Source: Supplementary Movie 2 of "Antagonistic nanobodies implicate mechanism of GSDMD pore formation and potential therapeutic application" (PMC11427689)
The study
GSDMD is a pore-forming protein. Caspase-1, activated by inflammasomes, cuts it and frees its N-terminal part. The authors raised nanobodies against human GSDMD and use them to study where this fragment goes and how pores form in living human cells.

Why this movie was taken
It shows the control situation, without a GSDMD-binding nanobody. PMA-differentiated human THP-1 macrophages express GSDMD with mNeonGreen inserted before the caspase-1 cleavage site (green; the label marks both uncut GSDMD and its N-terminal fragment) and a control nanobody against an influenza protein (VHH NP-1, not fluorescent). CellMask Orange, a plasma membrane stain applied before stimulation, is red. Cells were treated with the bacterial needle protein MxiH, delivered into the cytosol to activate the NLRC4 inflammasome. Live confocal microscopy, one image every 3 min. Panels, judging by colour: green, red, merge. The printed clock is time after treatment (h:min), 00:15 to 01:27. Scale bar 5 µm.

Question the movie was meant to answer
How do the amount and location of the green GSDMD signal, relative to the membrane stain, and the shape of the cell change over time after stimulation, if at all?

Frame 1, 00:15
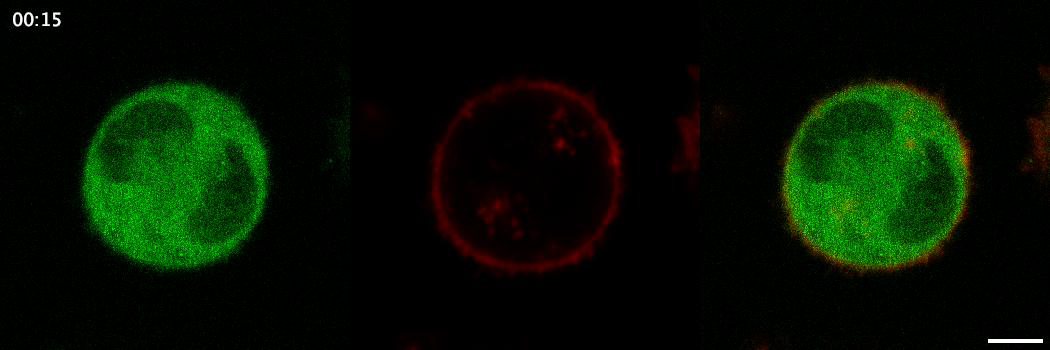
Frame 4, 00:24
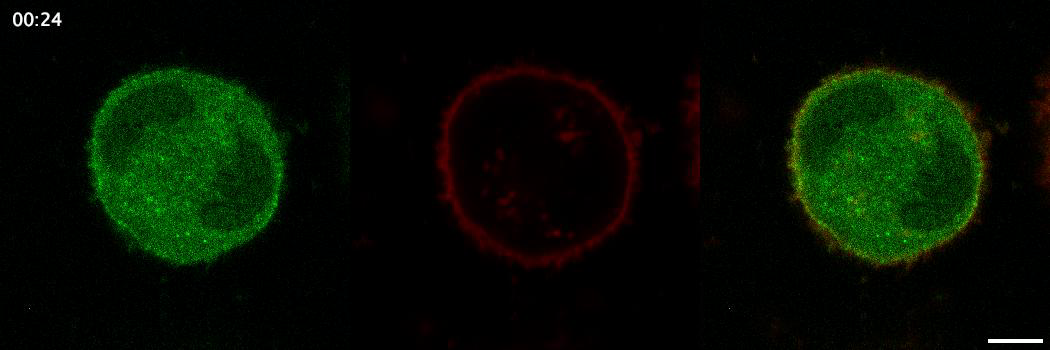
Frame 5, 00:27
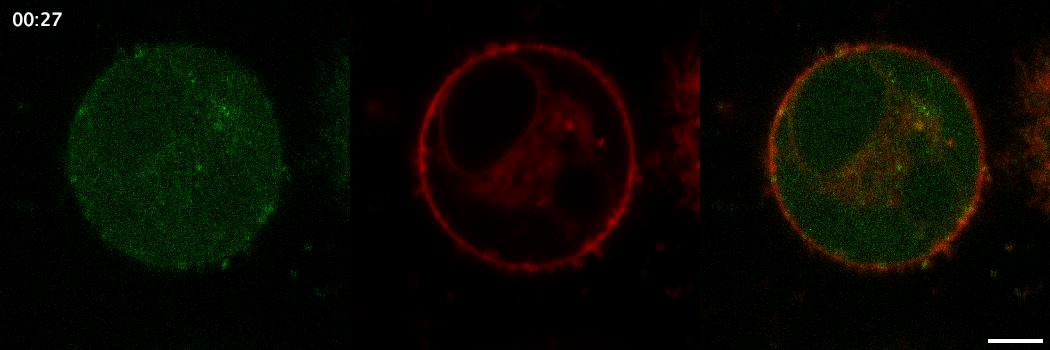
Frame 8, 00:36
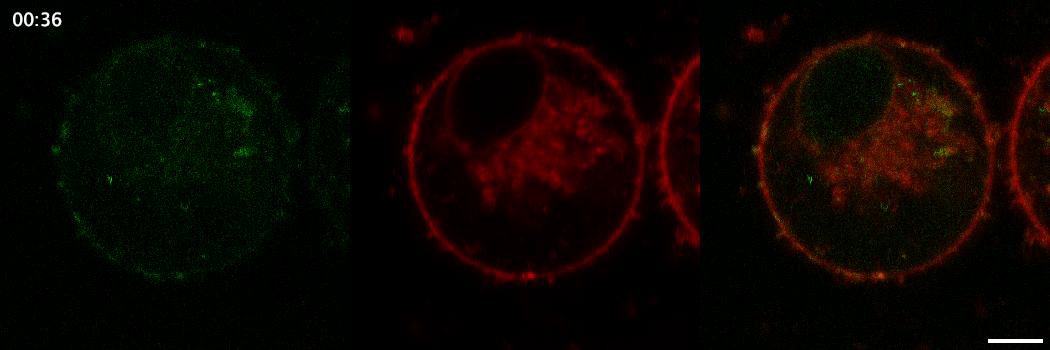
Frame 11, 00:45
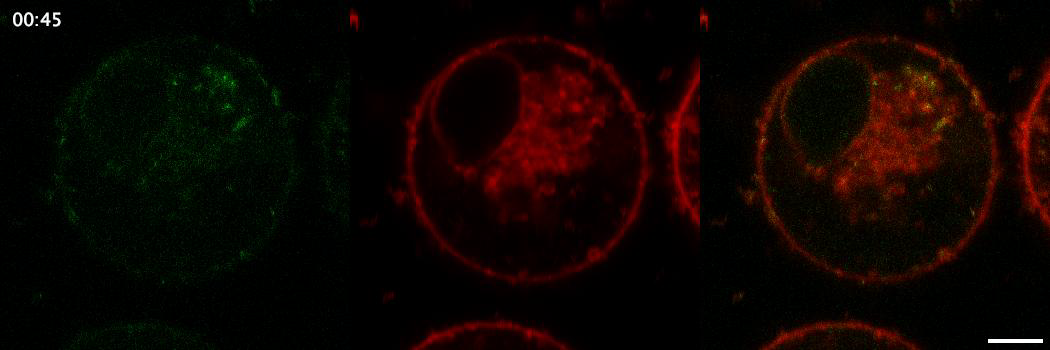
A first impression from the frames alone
One compact GSDMD focus appears in the last frames before permeabilisation and is gone from the plane 3 min later. Seen: a single focus about 1 µm across, much brighter than the cytosol, is absent at 18 min, present at 21 min and absent at 24 min. It has no matching CellMask spot of similar strength. The cell swells and drains between 24 and 27 min. Known: inflammasomes form one or a few micrometre-scale assemblies where caspase-1 is concentrated. Inference: this could be GSDMD gathered at an NLRC4/ASC/caspase-1 site, where its cleavage might begin. If it really disperses within 3 min, GSDMD would stay only briefly at the inflammasome. A mobile aggregate crossing the plane, or an extracellular particle lying against the cell, would look the same in one frame.

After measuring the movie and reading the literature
Gasdermin spot seen just before cell swelling
In both of the two filmed macrophages, the pore protein gasdermin D shows one bright, micrometre-sized spot in the last picture before the cell swells and leaks; whether this is where it gets cut was not tested.

First, what is missing: no movie shows GSDMD together with an inflammasome marker, there is no caspase-1-inhibited, ASC-deficient, uncleavable or unstimulated live control, and each movie shows one plane every 3 min or slower. None of these tests could be run, so what follows is a timed observation in two cells plus an untested identity.

Gasdermin D is cut by caspase-1, and its N-terminal part then perforates the cell. The first reader noticed one bright green focus at 00:21. It is real: about 1.1 x 0.8 µm, at least 1.9 times the cytosol, while nothing in the two earlier frames exceeds 1.24 times. It lies about 1.4 µm inside the cell edge without a CellMask counterpart. One correction: the cell has already grown by 11% and lost green signal at 00:24, so the focus is in the last picture before swelling.

The only other movie with this label, S1, shows the same: one CellMask-negative focus, 1.3 x 0.9 µm and 1.44 times the cytosol, at 00:39, in none of the eight earlier frames, with swelling by 00:42. That is 2 of 2 cells. Random placement among pre-swelling frames would give this once in 27, but it was noticed after the fact; the second cell alone gives 1 in 9. Two of three detectors did not rank the weaker S1 focus first.

I infer that GSDMD gathers at a newly built inflammasome (about 50%). In Movie S6 one cell shows a caspase-1-CARD speck of matching size at 00:41, before outside nanobody enters from 00:49, and caspase-1 binds full-length GSDMD in vitro. Against this, only 1 of 3 leaking cells in S6 shows that order; in the other two a speck came into view only after leakage. The S6 speck grows and persists, whereas the GSDMD focus is seen once. A paper on NLRP3 places caspase-1 activity away from the speck. An aggregate crossing the plane and cut GSDMD on an organelle remain serious rivals; small puncta increase in the next frame in both cells.

Rapid dispersal is not supported: specks in S6 come and go from the imaged plane, and a ballooning cell can carry a spot away.

The paper reports loss of signal and later CellMask-positive internal deposits, but in what I could read no focus before swelling. Fig. S4, closest to this experiment, was not supplied. Searches found no live imaging of GSDMD at an inflammasome. A GSDMD-mNG line with a speck reporter in fast z-stacks would decide.

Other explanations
(1) Aggregate or autofluorescent body crossing the plane: about 0.2. For: single plane, single frame, only 2 cells. Against: no comparable focus in 10 other pre-swelling frames, both in the last one. (2) Already cleaved GSDMD-NT on an organelle or vesicle, an early form of the internal accumulations the paper reports: about 0.2. For: small puncta number 7 (main frame 4) and 6 (S1 frame 10) in the next frame, against 0-1 before, and a bright S1 spot follows in frame 11. Against: no CellMask peak at either focus (14 and 31, below surroundings) whereas the frame 11 spot has 124; CellMask-negative organelles are possible and the red channel is blocky from compression. (3) Passive trapping of over-expressed protein or mNeonGreen in a forming speck: a sub-case of the best explanation (within its 0.5), not separable here. (4) Extracellular particle against the cell: about 0.07. Both foci lie inside the CellMask line in plane (15 and 26 px deep), but one above or below is not excluded. (5) Camera, compression or display artefact: about 0.03; many pixels wide, also in the merge panel of the main movie, repeats in a second cell.

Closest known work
Nearest opened: PMC11427689, the source: same movies; shows single C1C specks after MxiH and GSDMD-NT at internal CellMask sites. What is left as new: one CellMask-negative GSDMD focus in the last frame before swelling (2 of 2 cells). PMC10369405 (opened): full-length human GSDMD binds caspase-1 (C285A) at exosite and active site in vitro; no cell imaging. PMC8566762 (opened by keyword; abstract): caspase-1 activity spatially distinct from the NLRP3:ASC speck; speaks against the speck as the main cleavage site; GSDMD passages only in introduction and references. PMC10411722 (opened by keyword; abstract): no direct evidence that specks are the site of inflammasome activity. PMC6294780 (opened by keyword): order of single-cell pyroptosis events; passages found do not image a GSDMD focus. PMC10636019 (abstract only): cryo-ET of ASC/caspase-1 puncta. Lead from memory, untested: He et al. 2015 (PMC4670995), which I recall as reporting biochemical GSDMD recruitment to the NLRP3 inflammasome; not in the open collection. If right, the biochemical idea is already known and only the live image and its timing would be new.

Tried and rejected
Hot pixel or noise: rejected, 87 and 107 px at half maximum with z 6.9 and 4.2. Gross refocus in the main movie: nuclear pattern correlation 0.89, 0.91, 0.88, though a z shift of about 1 µm is not excluded. CellMask-rich endosome: no local red peak, with the compression caution. Dispersal in 3 min: not supported, single plane. First reader's swelling time (24-27 min): corrected to 21-24 min. Detectors in checks did not rank the S1 focus first; it was first seen by eye and then measured in all frames, so that measure was chosen after seeing it. Puncta rise (0-1 to 6-7): kept only as weak support for rival 2, because lower cytosol signal also unmasks puncta. Use of Movie S6 as general timing proof: withdrawn, 1 of 3 cells.

